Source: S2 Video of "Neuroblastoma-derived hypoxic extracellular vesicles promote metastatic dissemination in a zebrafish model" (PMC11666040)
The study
The authors isolate extracellular vesicles (EVs, about 100 nm on average) from the medium of human neuroblastoma cells (SK-N-DZ or IMR32) grown in normal (20%) or low (1.5%) oxygen, inject them into the blood of zebrafish embryos, and test what they do to host cells.

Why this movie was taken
It is part of the live imaging of injected EVs and blood vessels. A Tg(fli1:EGFP) embryo, whose endothelial cells express EGFP (green), was injected at 48 hours post fertilization into the Duct of Cuvier with neuroblastoma EVs labelled with the membrane dye DiI (red); free dye was washed out beforehand. The single panel shows an intersegmental vessel, imaged by confocal microscopy, 25X. The text refers to about 30 min after injection, but the exact start, frame interval and duration are not given. Which cell line and oxygen condition the EVs came from is not stated. 57 frames, no printed clock. Scale bar 5 µm.

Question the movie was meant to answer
Where are the labelled EVs relative to the endothelial cells of the vessel, and how do they behave over time?

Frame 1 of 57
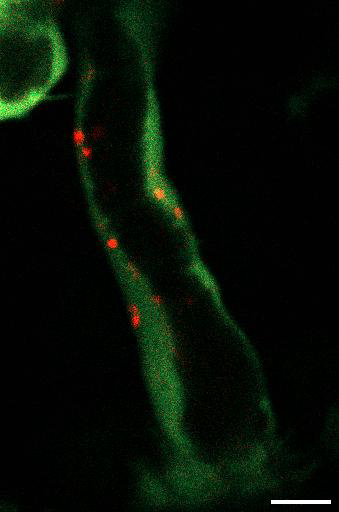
An intersegmental vessel, one of the small trunk vessels between the somites, is a tube of a few flattened endothelial cells around a lumen that carries blood. EGFP fills these cells and outlines the wall, while unlabelled plasma leaves the roughly 5 µm lumen dark. The wall thins to about 1 µm in places and swells to around 3 µm along one side, probably where a cell body and its nucleus lie. Injected EVs arrive with the blood; they may flow past, stick to the luminal membrane, or be endocytosed and carried in endosomes. In other zebrafish work, venous endothelium and macrophages clear many circulating EVs. The movie asks what happens at this wall.

Already, most DiI is held at the endothelium rather than free in the lumen. Several puncta overlap EGFP on both walls, and some sit toward the outer edge of the wall, which suggests uptake, although one optical plane cannot exclude vesicles on the surface above or below. The brightest puncta are nearly 1 µm across, so although blur enlarges a 100 nm EV, they are probably clusters or cargo pooled in endosomes. Fainter DiI in the lumen could be passing or out-of-focus EVs. A still frame cannot show whether the puncta are anchored or moving.

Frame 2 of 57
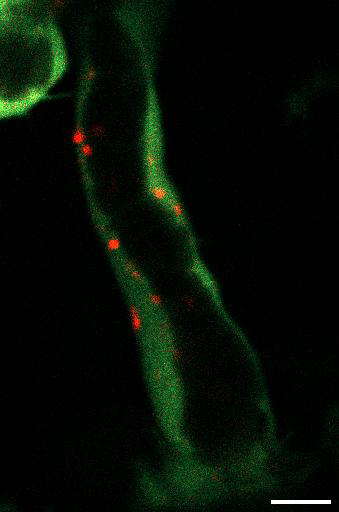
The endothelium keeps hold of its EV cargo over this interval: the bright DiI puncta on both walls return to nearly the same places, shifting by only a few tenths of a micrometre at most. Vesicles carried freely by the blood would probably have been swept away between frames, so these are bound to the endothelial cells or enclosed within them. Small shifts fit endosomes jostling in the cytoplasm, but also vesicles tethered to a moving membrane.

Two fainter puncta that seem to lie in the lumen also persist, which makes passing EVs a less likely explanation for them; they are probably held on the vessel wall just above or below the optical plane. In the thick part of one wall, a faint punctum appears about 1 µm further along the cell than one seen before. That could be an endosome being transported, or a different one entering focus; two frames cannot decide.

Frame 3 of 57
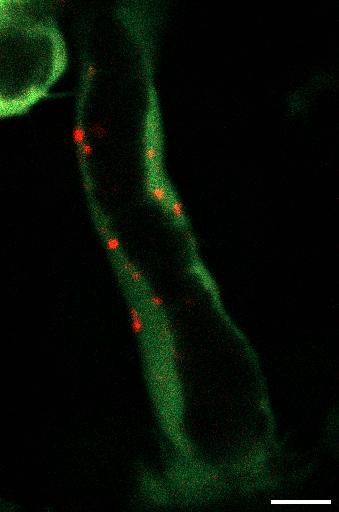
The endothelial cells still hold their EV cargo, but one DiI punctum now moves on its own. In the thicker stretch of the wall opposite the brightest pair, a punctum inside the EGFP-filled cytoplasm shifts about 0.5 µm along the cell and brightens, while its two neighbours in the same wall stay put. Because the wall itself does not shift with it, vessel movement is an unlikely cause. The punctum is probably an EV-loaded endosome being carried along the cytoskeleton. A vesicle sliding on the cell surface, or one signal fading as another enters focus, is still possible, and the brightening fits a change in focus.

The elongated DiI patch at the outer edge of the other wall is still made of two touching spots, as it was in frame 1, with most of its signal at one end, so it is probably several EVs or endosomes held close together. The other bright puncta move no more than about 0.2 µm, which suggests they are tethered or confined.

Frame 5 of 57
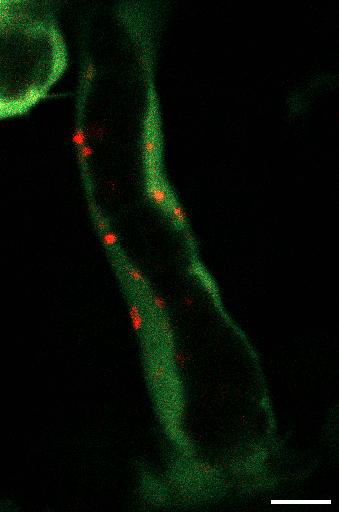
The endothelial cells are probably carrying some of their EV cargo along the wall while other cargo stays anchored. In the thick stretch of wall, the uppermost DiI punctum moves about 0.6 µm along the cell, away from its two neighbours, in two similar steps in the same direction. In the opposite wall, the isolated bright punctum moves about 0.5 µm toward the brightest pair, also in steady steps. That pair and the first punctum's neighbours shift a few tenths of a micrometre the other way, so shared vessel movement cannot explain the two travellers. Steady movement along the cell fits endosomes transported on microtubules better than random jostling, but three frames are few, and drift along the membrane remains possible.

Farther along the isolated punctum's wall, a faint DiI spot is lost beside its brighter neighbour, after the two looked joined. The compartments may have merged, or the spot may have left focus. The two-part patch at the outer edge stays in place.

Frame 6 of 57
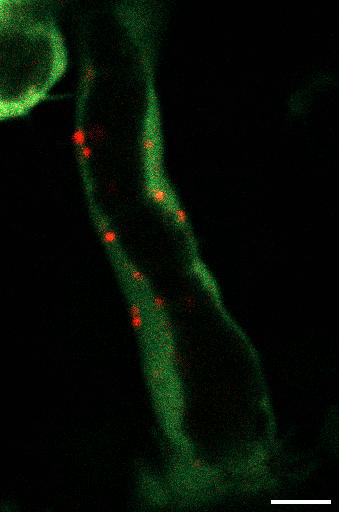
The endothelial cells still retain nearly all their EV cargo, and the outer-edge DiI patch remains two puncta about 0.9 µm apart, the lower one brighter. The gap between them has been there since frame 1 and does not widen, so nothing shows that compartments slid apart or divided; two EV clusters or endosomes are probably being held side by side.

Transport along the wall continues, but in smaller steps. The isolated punctum moves about 0.2 µm further toward the brightest pair, and the uppermost punctum in the opposite wall also only about 0.2 µm. The lowest punctum in that wall moves about 0.4 µm the other way while the one between them barely shifts, so neighbouring cargoes in the same wall are behaving independently. That fits endosomes moving on different tracks better than displacement of the vessel, though surface drift remains possible.

A faint luminal spot beside the thick wall loses about half its signal. It has already dimmed and brightened in earlier frames, so drifting in and out of focus is more likely than detachment.

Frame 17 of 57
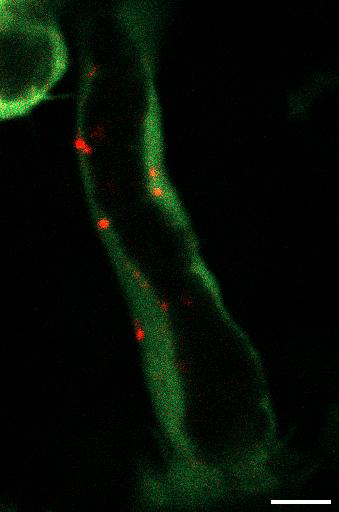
The endothelial cells are redistributing their EV cargo along the wall while the vessel keeps its shape, which strengthens the case for endosomal transport. The isolated DiI punctum ends about 1.2 µm closer to the brightest pair, mostly in a late run after showing little net movement. In the same wall, the outer-edge doublet creeps about 1 µm the opposite way. Pausing, running and opposite directions suggest motors on cytoskeletal tracks, rather than the steady movement suggested earlier, though sliding on the membrane remains possible.

In the opposite wall, the uppermost punctum leaves its old position. Later the lowest one moves toward the middle one and is lost beside it, then a spot emerges on the far side, now nearly 2 µm away. Cargo may have passed the middle compartment, or briefly docked with it; identity is uncertain where the signals overlap.

The brightest pair draws together from about 1.4 to 0.7 µm, almost touching, but fusion is not shown.

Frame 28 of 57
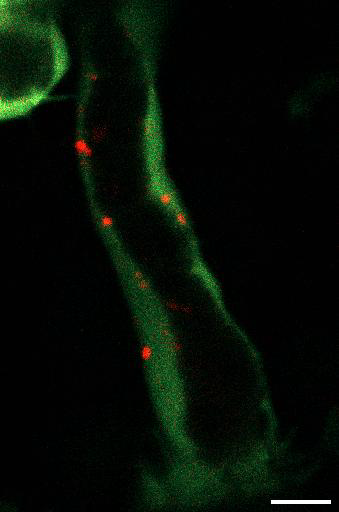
The endothelial cell in the wall opposite the brightest pair is probably shuttling EV cargo back and forth, and one carrier may first shed a piece. A DiI punctum about 2.7 µm from the stationary middle punctum lengthens (frame 21), and a fainter spot separates from it (frames 22-23), then heads about 1.6 µm away before fading. This resembles endosome fission, though two overlapping compartments parting would look the same. The brighter part then runs the other way, reaches the middle punctum in about two frames and overlaps it. A spot emerges on the far side, slowing about 2 µm beyond, where the wall starts to thin. The path stays within the cytoplasm, as expected if motors reverse an endosome on cytoskeletal tracks; the overlap hides whether cargo was exchanged.

One cargo leaves the EGFP-filled wall: the faint punctum at the luminal border of the thick wall, which lay just inside that border in frame 17, is now about 0.7 µm beyond it. Slow-moving signal there is probably on the curved wall above or below the plane, so it may be creeping around the vessel; a tethered vesicle in the lumen is also possible.

The outer-edge cargo moves another 1.6 µm away from the brightest pair, mostly early on, and its faint partner is lost. The brightest pair barely moves.

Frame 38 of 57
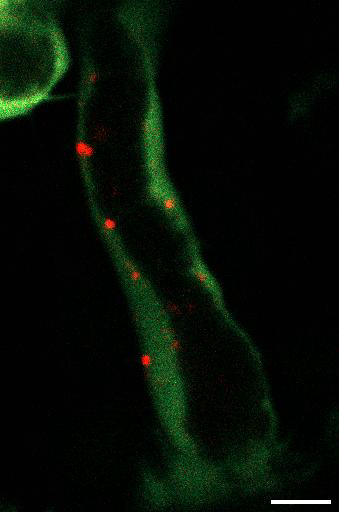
The endothelial cell appears to be carrying EV cargo over several cell-wall thicknesses: the DiI punctum beyond the middle neighbour hesitates for about a frame, then moves on in the same direction, about 5 µm farther along the wall. It stays in the narrow EGFP band as the wall thins, halts for about three frames where the wall thickens again, then advances about 0.8 µm. Run, pause and run fit an endosome on microtubules, though a vesicle creeping along the luminal surface with the flow could look similar. EGFP does not mark junctions, so whether it nears a cell border is unknown.

In the thick part of the other wall, two dim puncta about 1 µm apart come together in three frames and stay as one brighter spot. Only one of them moves, away from the outer-edge punctum, while its partner stays in place. Two endosomes have probably docked or fused; the signal is too noisy to tell which.

A very dim spot nears the brightest pair along the thin wall, is lost close to it, and one reappears heading back. This may be a small carrier visiting the pair, but its identity is not secure.

The middle punctum shifts only about 0.5 µm along the traveller's path, and the outer-edge punctum about 0.7 µm away from the brightest pair. The pair itself stays put.

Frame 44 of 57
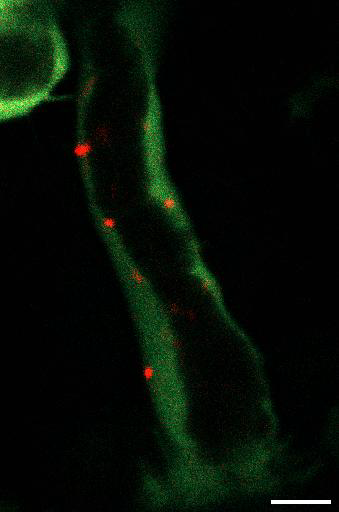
The endothelial cells continue to move some EV cargo while holding the rest in place, and the long-distance traveller now pauses. It advances about 0.7 µm further along the wall opposite the brightest pair, mostly in the first two frames, then stops where the wall thins, and its DiI signal fades. Neighbouring puncta stay bright, so it probably left the optical plane around the curved wall; bleaching or release of its contents is less likely.

The outer-edge punctum creeps about 1 µm farther from the brightest pair in small, fairly even steps, unlike that traveller's earlier fast run. This could be slow endosome transport or drift along the abluminal side, since it lies at the EGFP boundary.

The brightest pair stays anchored but its two lobes turn relative to each other, as loosely tethered neighbours might. Near the filopodium-like process that reaches this vessel, a dim punctum stretches along the wall in the last frames, perhaps a tubular endosome or cargo starting to move.

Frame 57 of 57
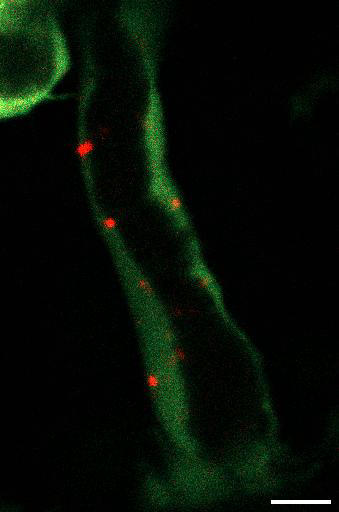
The endothelium still holds its EV cargo at the end of the movie, and cargo near the filopodium-like process leaves its place. The stretched punctum there comes apart: most of its faint signal slides about 2 µm along the wall, away from the brightest pair, until it is lost around frame 51, while a small spot appears once on the pair's side in frame 47. An elongated endosome may have split, though overlapping compartments parting would look similar.

In the thick wall, the outer-edge punctum moves about 0.9 µm farther from the brightest pair. The dim punctum below the isolated one loosens, then tightens again about 0.5 µm farther the same way, and a faint spot at the luminal border seems to follow. The EGFP-filled bulge itself shifts only about 0.2 µm in that direction, so a moving cell body can explain only a small part of this creep.

In the opposite wall, the middle punctum shifts about 0.5 µm outward and then holds. The long-distance traveller remains near its stopping place, dimming and becoming visible again, which favours changing focus over bleaching or release.

The brightest pair stays in place and its lobes turn a little further. Overall, cargo stays at the wall with mixed mobility, consistent with uptake into endosomes but not proving it.

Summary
Blood delivers injected EVs to the intersegmental vessel, where they can flow past, stick to the endothelium or be endocytosed. From frame 1, most visible DiI is already at the vessel wall, so arrival and any uptake came before the movie. The endothelium then holds this cargo while redistributing it. In frames 1-17, the isolated punctum moves about 2 µm toward the brightest pair, while the outer-edge doublet creeps the other way. In the opposite wall, a punctum passes or briefly meets a stationary neighbour twice: it runs about 4.6 µm one way (frames 13-19), then reverses (frames 23-28), pauses, and travels about 5 µm farther within the EGFP band before stalling after about frame 40. Some compartments appear to split (frames 21-23 and 44-51) and two dim ones join (frames 28-31). The brightest pair stays in place as a unit: its brighter member closes on the dimmer one and swings round it, about 1.2 µm in all. The outer-edge punctum moves about 5 µm over the whole movie, while the EGFP-filled bulge beside it shifts only about 0.5 µm, so cell movement explains little of that creep. Endosomal transport is the most likely cause of the fast runs.

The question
Partly answered. The bright DiI signal stays at or within the endothelial wall throughout (frames 1-57), and little is seen free in the lumen, although fast-flowing EVs could escape detection. The faint luminal spots persist or creep slowly, so they are probably on the curved wall out of plane or tethered; one leaves the luminal border of the thick wall and ends about 0.8 µm beyond it (frames 17-33). Puncta surrounded by EGFP in the wall opposite the brightest pair (frames 1-28) and the traveller following that wall (frames 28-38) suggest internalization. Mobility is mixed: pauses, runs in opposite directions, reversal and slow creep. A single optical plane cannot separate endosomes from vesicles on the surface above or below, and there is no endosome marker. Individual 100 nm EVs are not resolved, entry is not seen, and without a frame interval speeds are unknown.

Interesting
1. One cargo runs, reverses, pauses and runs again (frames 13-38). Reversal argues against passive drag by flow, so a motor-driven endosome is likely; I am moderately confident, because its identity is lost briefly at each overlap. In cultured endothelial cells, tumour EVs are endocytosed and their fast transport needs microtubules (PMC9982592). Rab5 or Rab7 reporters would test its identity here, and nocodazole its need for microtubules. Stopping the heart briefly would test whether flow contributes.

2. The outer-edge punctum creeps about 5 µm along the tissue-facing side of the wall (frames 1-57), roughly ten times the shift of the cell bulge. It could be cargo near the basal membrane, possibly on its way out of the vessel, or a slow endosome. Confidence in the movement is high, in its meaning low. Fast z-stacks with a membrane marker would separate these.

3. The brightest pair draws together from about 1.4 to 0.7 µm by frame 17, then stays together while its axis turns; over the whole movie it turns about 100 degrees. A dim spot nears it in frames 26-30, and one moves away in frames 33-37. This could be endosome clustering or docking, with small carriers visiting; confidence is low. Two EV batches in different dyes, with super-resolution imaging, would show mixing. DiI transfer or aggregation needs a dye-only control and protein-tagged EVs.

